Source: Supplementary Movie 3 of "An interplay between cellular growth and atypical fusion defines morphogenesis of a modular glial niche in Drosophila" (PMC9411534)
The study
Cortex glia (CG) are glial cells that form a net-like structure around neural stem cells in the larval central nervous system. The authors ask how this structure is built as the larva grows, including how CG behave in the cell cycle, using clonal labelling, fixed-tissue markers and live imaging.

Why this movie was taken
It is part of the examination of the CG cell cycle. A whole larval brain was dissected and kept alive in culture medium, then filmed by confocal microscopy on the ventral side of the ventral nerve cord. RFP-tagged histone (Hist::RFP, shown in grey) is expressed in CG and marks their chromatin; membranes and cytoplasm are not labelled. Single panel, close-up view. The printed clock runs from -1 to 31 min over 33 frames, about 1 min apart; what time 0 marks is not stated. The larval age is not given. The matching figure stills have a 5 µm scale bar.

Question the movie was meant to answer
How does the chromatin of cortex glia change in shape, number and position over time?

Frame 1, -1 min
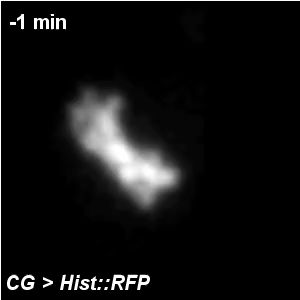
Cortex glia wrap the neural stem cells of the larval brain and their newborn neurons in a continuous membrane net, giving them trophic support and a protective niche. To keep enclosing a growing lineage, these glia must enlarge. Earlier work found that larval brain glia, taken as a whole, replicate DNA without dividing when the animal feeds (endoreplication; PMC7282672), while cortex glia are also reported to divide (PMC5754201); nuclear division without full cytokinesis is another possible route to large, multinucleate cells. Hist::RFP follows only the chromatin, so this movie can test whether a glial genome condenses and separates, but it cannot show whether the cytoplasm also divides.

At this moment, the glial chromatin is probably already condensed and in mitosis, near metaphase. It forms one compact, elongated mass with blunt projections along its edges and at both ends, as expected if chromosomes are gathered into a plate seen roughly side-on with their arms protruding. An interphase nucleus would more likely look rounded and smooth-edged. The mass is bent and uneven, broader and dimmer at one end, so some chromosomes may still be congressing, or the plate may be tilted. A large, possibly polyploid chromosome set could also make it irregular. A deformed or pyknotic nucleus can't be excluded from one frame; orderly separation into two sets would settle the matter in favour of mitosis.

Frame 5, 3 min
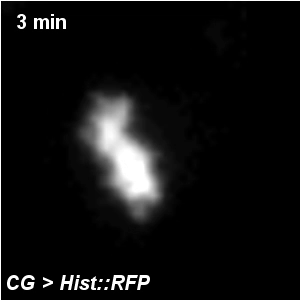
The glial chromosomes have not separated, but they are being moved actively, which fits a spindle still gathering and aligning them before anaphase. Over four minutes the chromatin stays one connected mass, yet its arms change from minute to minute. The smooth bend becomes a sharp kink between two lobes, then partly straightens into a somewhat shorter, more compact bar whose long axis has turned. Probably kinetochore microtubules are pulling chromosomes toward the equator while the whole plate tilts or rotates, as metaphase plates do in other *Drosophila* cells. The larger lobe ends up brighter, which could mean tighter packing or simply chromatin turning into the focal plane.

This restlessness weakens the pyknosis reading, since dying chromatin usually rounds into smooth, inert balls. The smaller lobe remains dim and splayed, so alignment looks incomplete; late prometaphase may be a better label than metaphase. The kink is not segregation, because the lobes stay joined and do not move apart.

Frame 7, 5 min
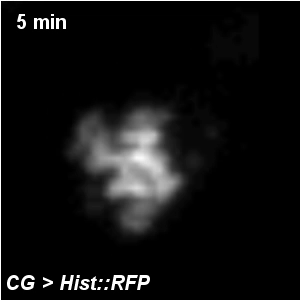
The glial chromosomes are probably entering anaphase. Within one minute the compact bar opens lengthwise into two closely apposed rows, joined along much of their length and splayed at both ends, as expected when sister chromatids begin to part across a plate seen side-on. By 5 min the chromatin has spread sideways into two ragged, roughly parallel bands, still bridged near the middle. In other cells this step begins when the anaphase-promoting complex frees separase to cut cohesin, letting spindle microtubules pull sisters apart; the same is likely here.

The bridges may be chromosome arms trailing behind their centromeres, or bands overlapping in depth. The dimmer signal fits the same histone spread over a larger area, but a plate tipping face-on could also look broad, open and dim, so clear separation is still needed. If this is anaphase, my earlier preference for late prometaphase was too early: most chromosomes were probably already aligned at 3 min.

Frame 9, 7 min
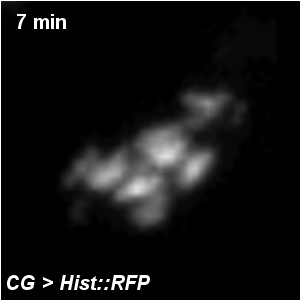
The glial chromosomes are in anaphase and moving apart along one axis, although they look like several pieces. Within a minute the joined mass opens into short bars and clumps, some still linked around a central gap, and by 7 min about half a dozen unequal masses are strung along an oblique axis. That axis lies roughly perpendicular to the earlier plate. The chromatin along it is weighted into two similar halves, whose spacing about doubles from 5 to 7 min, as expected on a bipolar spindle. The fly has only a few large chromosomes, so single chromosomes or small groups with trailing arms could be resolved as separate clumps.

Faint specks flank the chromatin at 5 min, and by 6-7 min a pair runs ahead of the main mass at each end. These are probably the tiny fourth chromosomes, the smallest in the fly genome and dot-like at metaphase (PMC6536484), which have no long arms to drag. A pair per set would suit a diploid cell, but ploidy can't be read from specks.

Extra spindle poles remain possible because poles are unlabelled, but nothing here requires them. Apoptotic fragmentation is less likely, since the pieces sort symmetrically and their total Hist::RFP stays steady.

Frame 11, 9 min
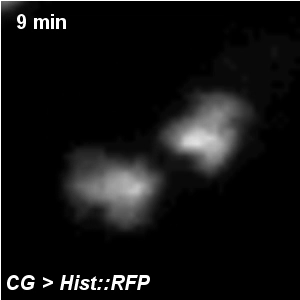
The glial chromosomes are gathering into two sets, which confirms a bipolar anaphase moving toward telophase. By 8 min the half-dozen clumps have sorted into two clusters, as a dark gap opens between the central groups. By 9 min the clumps within each cluster have largely merged into one lobed mass, and the two masses are similar in size and carry similar amounts of Hist::RFP, with no clear chromatin bridge. The clumps seen at 7 min were therefore probably chromosomes travelling unevenly toward two poles, although extra poles that later clustered can't be excluded.

In other animal cells, chromosomes draw together at the poles and proteins such as BAF hold them so that one envelope encloses each set; something similar may be starting here. The softer outlines could mean early decondensation or loss of focus. Apoptotic fragmentation is now less likely still, since fragments would not be expected to regroup into two comparable masses. Whether the cytoplasm divides remains unseen.

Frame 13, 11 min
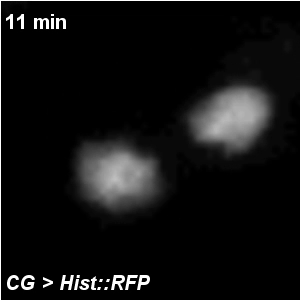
The glial cell is probably passing from late anaphase into telophase, with each chromosome set being packed into a single daughter nucleus while the two are still moving apart. By 10 min the lobes of both masses have mostly filled in, and by 11 min each is a rounder, more continuous body. The bright knot in one mass fades into a more even signal, as expected if chromosomes lose their individual packing and start to decondense, though a focus shift could add to this. A notch persists on the side of that mass nearer its sister, so its chromosome groups have not fully merged.

The clear gap between the sets widens, partly because each has drawn in its edges but also because their centres have moved about a fifth farther apart since 9 min. Late spindle elongation could drive this. Nearly all of the outward movement belongs to the notched set, while both also drift sideways together, probably with the tissue. Two similar masses without visible stray fragments keep an apoptotic reading unlikely. Nuclear division now looks likely; cytokinesis remains untested.

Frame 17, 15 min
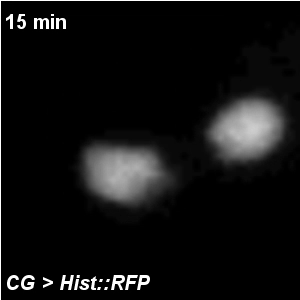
The two glial chromosome sets are probably still in telophase, each consolidating into one nucleus. The notch that split one set is still there at 12 min but has filled in by 13 min, leaving a smooth oval, as expected if its last chromosome groups have been drawn together under a shared envelope. That set becomes slightly smaller and brighter rather than swelling, so my suggestion of decondensation at 11 min was premature. In other cells, nuclei expand once pores open and import resumes; that growth isn't evident here.

Its sister rounds up by 13 min, then turns angular, with a dim extension on the side nearer the first set. This could be chromatin out of focus, a trailing arm, or a soft nucleus deformed by its surroundings.

The distance between the sets now barely changes as both drift, so chromosome separation has probably finished. Whether a furrow or membrane lies between them is still unknown.

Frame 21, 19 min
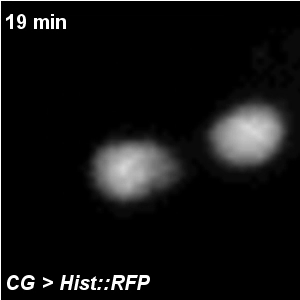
The two chromatin sets now behave like newly formed nuclei, probably in late telophase, although neither has visibly expanded. The rounder set briefly becomes angular at 16 min, with a blunt point toward its sister, then smooths again by 18-19 min, so its surface still seems deformable. Its sister loses its corners, but the dim side facing the first set persists as a broad shoulder beside a brighter body. That persistence makes a trailing chromosome arm less likely and favours a lobed or tilted nucleus partly out of focus, or a region of looser chromatin. Without nuclear growth, decondensation remains unproven.

The two sets also edge closer, mainly because the shouldered one shifts toward its sister. In other cells, daughter nuclei can drift back as the spindle disassembles, especially where no furrow holds them apart; here, tissue movement or rotation in depth could look the same. The approach therefore hints at, but does not show, a shared cytoplasm.

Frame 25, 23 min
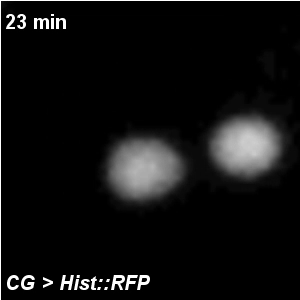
The two chromatin sets have now become smooth, rounded daughter nuclei, probably finishing telophase as envelopes close around them. The shouldered nucleus first narrows to a dim tip facing its sister at 20-21 min, then absorbs it by 22-23 min, ending nearly round with a more even Hist::RFP signal. The dim side was therefore probably part of that nucleus being drawn in, or a lobe turning in depth, rather than a stray chromosome. Its sister also points briefly toward its partner at 20 min, then rounds. Rounding need not mean a finished lamina: in another cortex glial cell of the same study, filmed with Lamin::GFP, the chromatin sets rounded before a continuous lamin rim could be seen.

Neither nucleus clearly swells. Both dim together at 23 min, so that change is more likely from imaging than from decondensation of one nucleus. The nuclei keep approaching: from 19 to 23 min their centres come about a seventh closer and the gap between facing edges narrows by about a quarter. The first nucleus makes most of the move, and its sister also closes in. A shared cytoplasm would allow this, but so would tissue movement or rotation in depth; cytokinesis remains untested.

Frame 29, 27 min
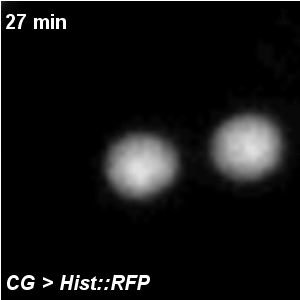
The two daughter nuclei have kept a steady spacing since 23 min and are probably passing from telophase into early interphase, though nothing here marks the cell-cycle phase. The first loses its slight taper toward its sister and both end almost circular, as expected if a closed envelope, and perhaps a forming lamina, now hold the chromatin in shape. The earlier approach has stopped and there is no sign that they will rejoin. This matters because in another cortex glial cell of the same study, chromosome sets that had separated met again within about 15 minutes and came to look like one body.

Hist::RFP steps up in both nuclei between 23 and 24 min, which points to a focus or imaging change rather than to chromatin. After that, the first nucleus brightens gradually in its interior until it matches its sister, while its total signal stays nearly constant; its chromatin is probably gathering into a rounder, thicker body rather than condensing again. The second nucleus becomes slightly broader, a first hint of swelling, though the step makes sizes before and after 24 min hard to compare. The brighter interior could be clustered heterochromatin, or just the thickest part of a rounded nucleus. The similar size and signal argue for a roughly equal share of chromatin, without proving equal chromosome sets. Whether they share one cytoplasm remains unseen.

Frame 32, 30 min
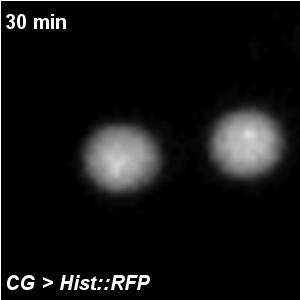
The two daughter nuclei are moving apart again while staying round and intact, so they are probably being repositioned in early interphase. Chromosome segregation ended long before, which makes a renewed anaphase pull unlikely. Most of the separation comes between 27 and 28 min, then slows; the first nucleus does nearly all the moving and the gap between facing edges widens by about half. In other cells, microtubule motors reposition nuclei after mitosis, and daughter cells can respread after a furrow closes. Either could act here, but one abrupt step is also what unevenly shifting tissue would give, so the movement does not show whether cytokinesis occurred.

Both nuclei also become broader, by about a tenth in area, and their Hist::RFP dimmer at the centre. The total signal of each hardly changes, so the same histone is probably being spread over a larger area rather than bleached. This fits modest swelling as import resumes and chromatin loosens, though flattening or a small focus change could contribute. Some unevenness remains inside, including a small bright spot in the second nucleus at 30 min. It may be clustered pericentromeric heterochromatin, but one frame cannot establish that.

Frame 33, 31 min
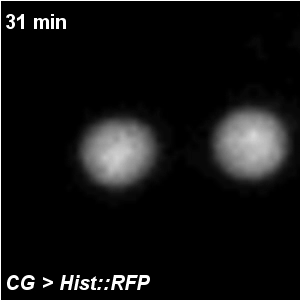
The two daughter nuclei keep moving apart while their chromatin takes on a more interphase-like, uneven texture. Both now shift outward, the second somewhat more than the first along the line joining them, and the step is about twice that of either of the two preceding minutes. The opposed directions argue against simple whole-field drift, but not against local tissue movement or motor-driven repositioning. Growth in this minute is slight and is seen mainly in the second nucleus, so swelling remains modest; since 27 min each has gained roughly 10-15% in area while its total Hist::RFP stayed nearly constant.

The second nucleus keeps its bright spot, though softer, which slightly strengthens the idea of clustered heterochromatin. The first shows a brighter central patch and small darker pockets near its edge, possibly chromatin-poor regions opening as chromosomes loosen; noise or a focus change could also produce them.

Overall, one condensed chromatin mass has separated through irregular clumps into two similar, round nuclei, strong evidence that this cortex glial cell completed mitotic nuclear division rather than endoreplication alone or apoptosis. Whether it now forms two cells or one binucleate cell needs a membrane or furrow marker.

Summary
Cortex glia enclose neural stem cells and must expand as the lineages they wrap grow. Here one glial cell, followed through Hist::RFP, carried out a mitotic nuclear division. From -1 to 3 min its condensed chromatin formed one irregular mass that bent and turned, probably as spindle microtubules aligned the chromosomes. At about 4-5 min the mass opened into two bridged bands, the likely start of anaphase. At 6-7 min the chromatin was strung in about half a dozen clumps along an axis roughly perpendicular to the earlier plate, with a pair of faint specks leading at each end; it sorted into two comparable sets by 8-9 min. The sets moved apart until about 12 min. Each then consolidated, one becoming a smooth oval by 13 min and the other staying angular or lobed until 22-23 min, probably as nuclear envelopes closed around them. The two nuclei drew closer until about 23 min, held their spacing until 27 min, then separated again. By 31 min both were round, somewhat broader and more textured, consistent with early interphase. Spindle, envelope and cytoplasm were never visible.

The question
The movie answers this clearly for a single glial cell. Its chromatin goes from one condensed, jagged mass (-1 to 3 min), through two bridged bands (5 min) and several clumps (7 min), to two sets (8-9 min) that become round nuclei (23-31 min). Number therefore goes from one to two, and the sets move apart, partly together, then apart again. This shows mitosis; endoreplication alone would leave one nucleus, and apoptotic fragments would not regroup into two similar nuclei. Separation need not be final in these glia: in another cell of the same study, two separated sets met again and came to look like one body. Here they stayed apart to the end. The movie answers only partly how glia behave in the cell cycle: ploidy, cytokinesis and how often such divisions occur remain unknown.

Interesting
First, the chromosomes separated as several clumps, with paired faint specks ahead of them (6-7 min). Few large chromosomes with trailing arms, led by the tiny fourth chromosomes (dot-like at metaphase, PMC6536484), would explain both on an ordinary bipolar spindle. A polyploid set or extra, later clustered poles is possible but not needed. I am confident of the clumps and specks, moderately of their identity. A fourth-chromosome probe, chromosome counts by FISH and live centrosome markers would test it.

Second, the daughter nuclei approached by roughly a fifth of their spacing between 15 and 23 min, then regained it by 31 min, much of it in one step at 27-28 min. Spindle disassembly followed by motor-driven repositioning could explain this, perhaps in shared cytoplasm, but so could tissue movement or rotation in depth. Confidence is high for the movement, low for the mechanism. Membrane, myosin-ring and microtubule markers in 3D would help.

Third, one nucleus rounded about ten minutes later than its sister. Late-joining chromosomes or unequal envelope assembly are possible, as is tilt. Confidence is low. Lamin or BAF imaging across many divisions would test it.

